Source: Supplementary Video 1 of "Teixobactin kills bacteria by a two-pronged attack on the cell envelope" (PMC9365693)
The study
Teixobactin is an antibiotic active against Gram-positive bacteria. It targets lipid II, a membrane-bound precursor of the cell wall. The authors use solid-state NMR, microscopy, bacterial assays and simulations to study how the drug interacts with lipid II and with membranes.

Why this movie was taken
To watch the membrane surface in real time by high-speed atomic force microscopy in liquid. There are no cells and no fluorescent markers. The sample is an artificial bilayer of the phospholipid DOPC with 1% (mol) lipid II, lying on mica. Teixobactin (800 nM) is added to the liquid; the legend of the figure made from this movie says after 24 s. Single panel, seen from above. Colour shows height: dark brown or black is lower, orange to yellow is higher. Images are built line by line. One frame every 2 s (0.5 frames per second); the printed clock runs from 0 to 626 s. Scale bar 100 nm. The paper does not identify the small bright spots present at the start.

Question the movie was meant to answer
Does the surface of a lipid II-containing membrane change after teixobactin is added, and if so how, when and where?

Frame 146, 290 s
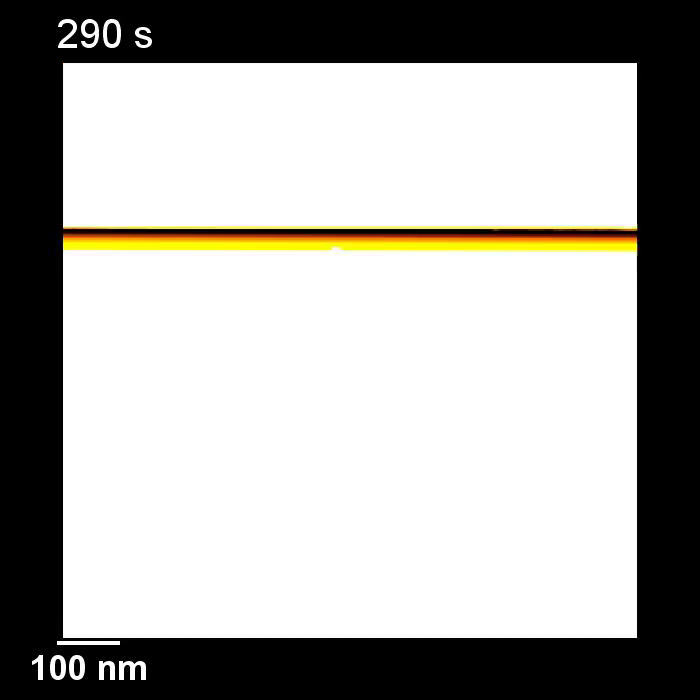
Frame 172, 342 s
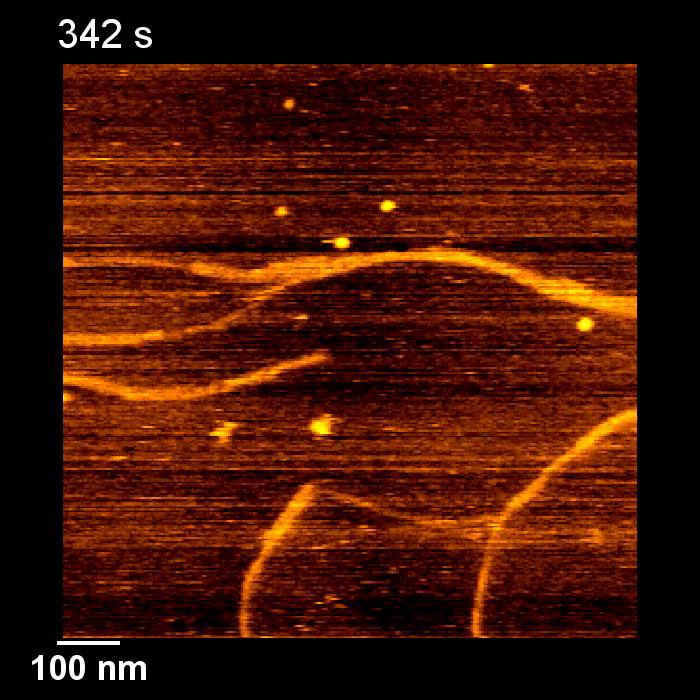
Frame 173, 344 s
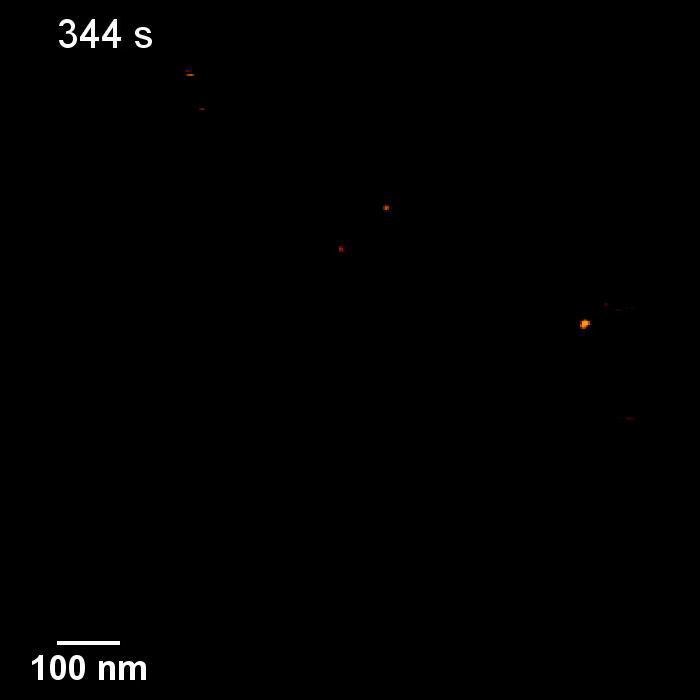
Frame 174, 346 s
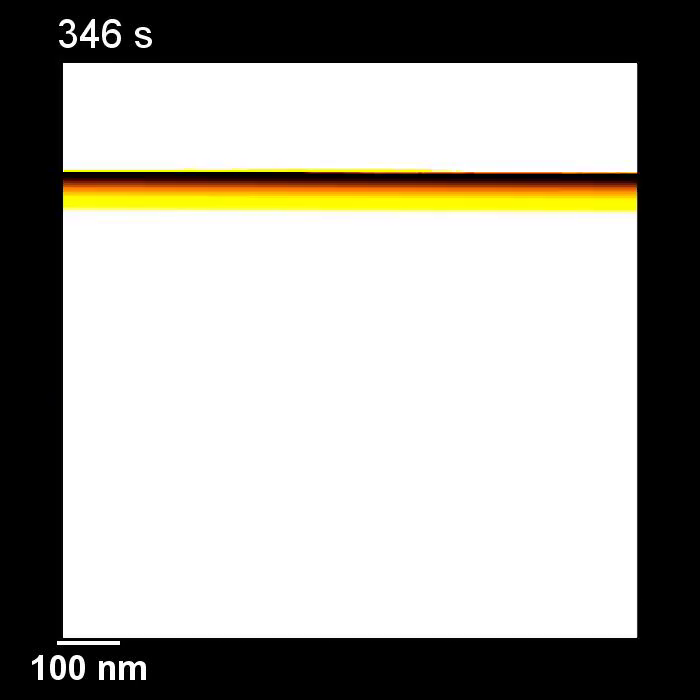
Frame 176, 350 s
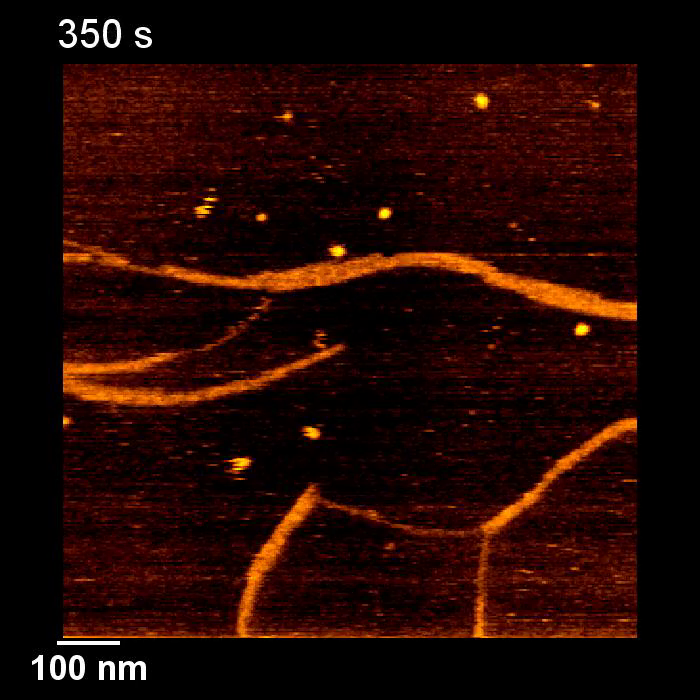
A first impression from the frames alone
A pit at the fibril's birthplace persists on the band edge for more than two minutes. Seen: a dark spot is present at 268 s. At 286, 304 and 320 s the first fibril ends at it from the right. By 320 s a second strand from the left edge reaches the same spot, and by 338 s the two are continuous. A dark spot can still be made out on the band's upper edge near the crest at 374, 392, 410 and 428 s. The notes treat it mainly as a possible start site; its persistence beside the finished band is unexplained. Inference: it could be a bilayer defect that favoured nucleation, captured both ends, and was then kept open or held by the fibril edge. If the fibril strains or thins nearby lipid, the edge of a defect is where that would show. A pit that is only a feedback artefact should follow scan direction rather than one site.

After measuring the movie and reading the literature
Membrane pit beside the first antibiotic fibril
In one movie, a single dark pit about 20 nm wide appears in a model membrane just before the first antibiotic fibril is seen, two fibril strands end at it before being bridged, and it stays at the edge of the growing band for minutes; it looks like a real small gap, but whether it started the fibrils, stopped them or was made by the scanning tip is untested.

The antibiotic teixobactin gathers lipid II into fibrils on a model membrane. The first reader saw a dark pit where the first fibril seems to begin, later on the edge of the finished band. Is it real, and is it a birthplace? Trace and retrace, true depth and a second example could not be tested; everything below rests on one pit in one movie.

The pit is real as an image feature. It is visible from 266 s, just before any fibril is resolved, and remains above the colour floor in bright frames. On the band edge it exceeds a matched null's 95th percentile in about 31 of 37 frames, and a kymograph follows a dark track from about frame 184 to the end. It lasts about six minutes, longer than reported. Weak points: only 8 of 14 early frames beat their null, frames 166-183 are nearly black and link the two periods only by position, and frames 237-314 have no matched null.

The birthplace reading is possible but not shown. The first clear fibril signal lies 60-108 nm to the right, then reaches the pit and ends beside it for about 40 s. That suits an obstacle. But a second strand is first seen as a short piece beside the pit and then lengthens away from it, and faint lines touch or pass it at 266 and 302 s, which suits growth from the pit. Two of two strands end there, and one bridge at 330 s passes below. My test of other fibril ends failed its positive control and is not used. In Video 2, by eye, short fibrils appear away from its hole.

Later the pit shifts about 80-90 nm along the band relative to the fibril network, itself remodelling. It stays beside the upper edge, 10-14 nm out in 12 of 13 sampled frames, as the band widens; the search was confined to that edge, and which side widened is not established. Being held by the fibril is untested.

Its origin is unknown. It follows disturbed scanning at 256-266 s, so the tip may have made it; a similar small pit occurs in a control without lipid II.

The source paper shows the pit in Fig. 2a without comment; ED Figs. 5 and 6 show other holes. The nearest known result I opened is plectasin, whose lipid II oligomers start at the membrane edge. What is left is a modest single-case detail.

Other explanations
1) Nucleation at the pit's edge (the reader's view), about 30%. For: pit comes first; curved line from it at frame 134; second strand lengthens away from it; plectasin oligomers start at membrane edges. Against: strongest first signal is 60-108 nm away; in Video 2 short fibrils start away from the hole, by eye.
2) End there by chance, about 25%. For: one pit, two ends. Against: two ends on opposite sides of one spot; no chance rate was computed.
3) Feedback artefact, about 5-10%. For: dark halos beside particles at frames 130-131. Against: no tall neighbour at first, survives re-engagement, stays at one drifting site.
4) As origin of the gap: punched by the tip, about 35%. For: it appears right after disturbed scanning at 256-266 s. Against: no direct evidence; similar pits in a control image. Compatible with 1 and the best explanation.
5) As origin: lipid strained by the fibril, about 5%; the pit comes first. Whether the fibril later keeps it open is untested.
6) More than one pit, about 20%: frames 166-183 are weak; continuous track only from about 184.

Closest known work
PMC11222147 (opened): plectasin on DOPC with 1% lipid II; oligomers start from the membrane edge and grow inwards. Same: lipid II-dependent assembly related to a bilayer edge. Different: sheets starting at a membrane edge, not strands ending at one small pit.
PMC6957514 (opened): annexin-V lattices beside small bilayer defects could not reseal them. Same: a small defect persisting beside an assembly. Different: other protein and lipids; no strand ends or sliding pit in the passages read.
PMC9365693 (source, opened): pit visible in Fig. 2a without comment.
PMC7275090, PMC7725780, PMC7368039: search results only, not opened.
Left as new: one pit at which two teixobactin-lipid II strands end, which shifts along the band and stays open for about six minutes.

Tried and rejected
The test of other fibril ends is withdrawn as evidence. Its 10 measurements are only 3 distinct fibril ends, from hand-converted positions; none was darker than the null's 5th percentile, but by the same measure the pit itself passed in only 1 of the frames used (161) and failed in 164, 170, 179, 188 and 197, so the negative does not count.
Single-seed tracking lost the pit. Random-window null was weak; replaced by an edge-matched null. Noise-based height scale inconsistent. Particles P1 and P2 move relative to the pit, so only a coarse before/after picture was kept. Searches for mobile holes and defect-edge fibril nucleation gave no direct match; a limited search.

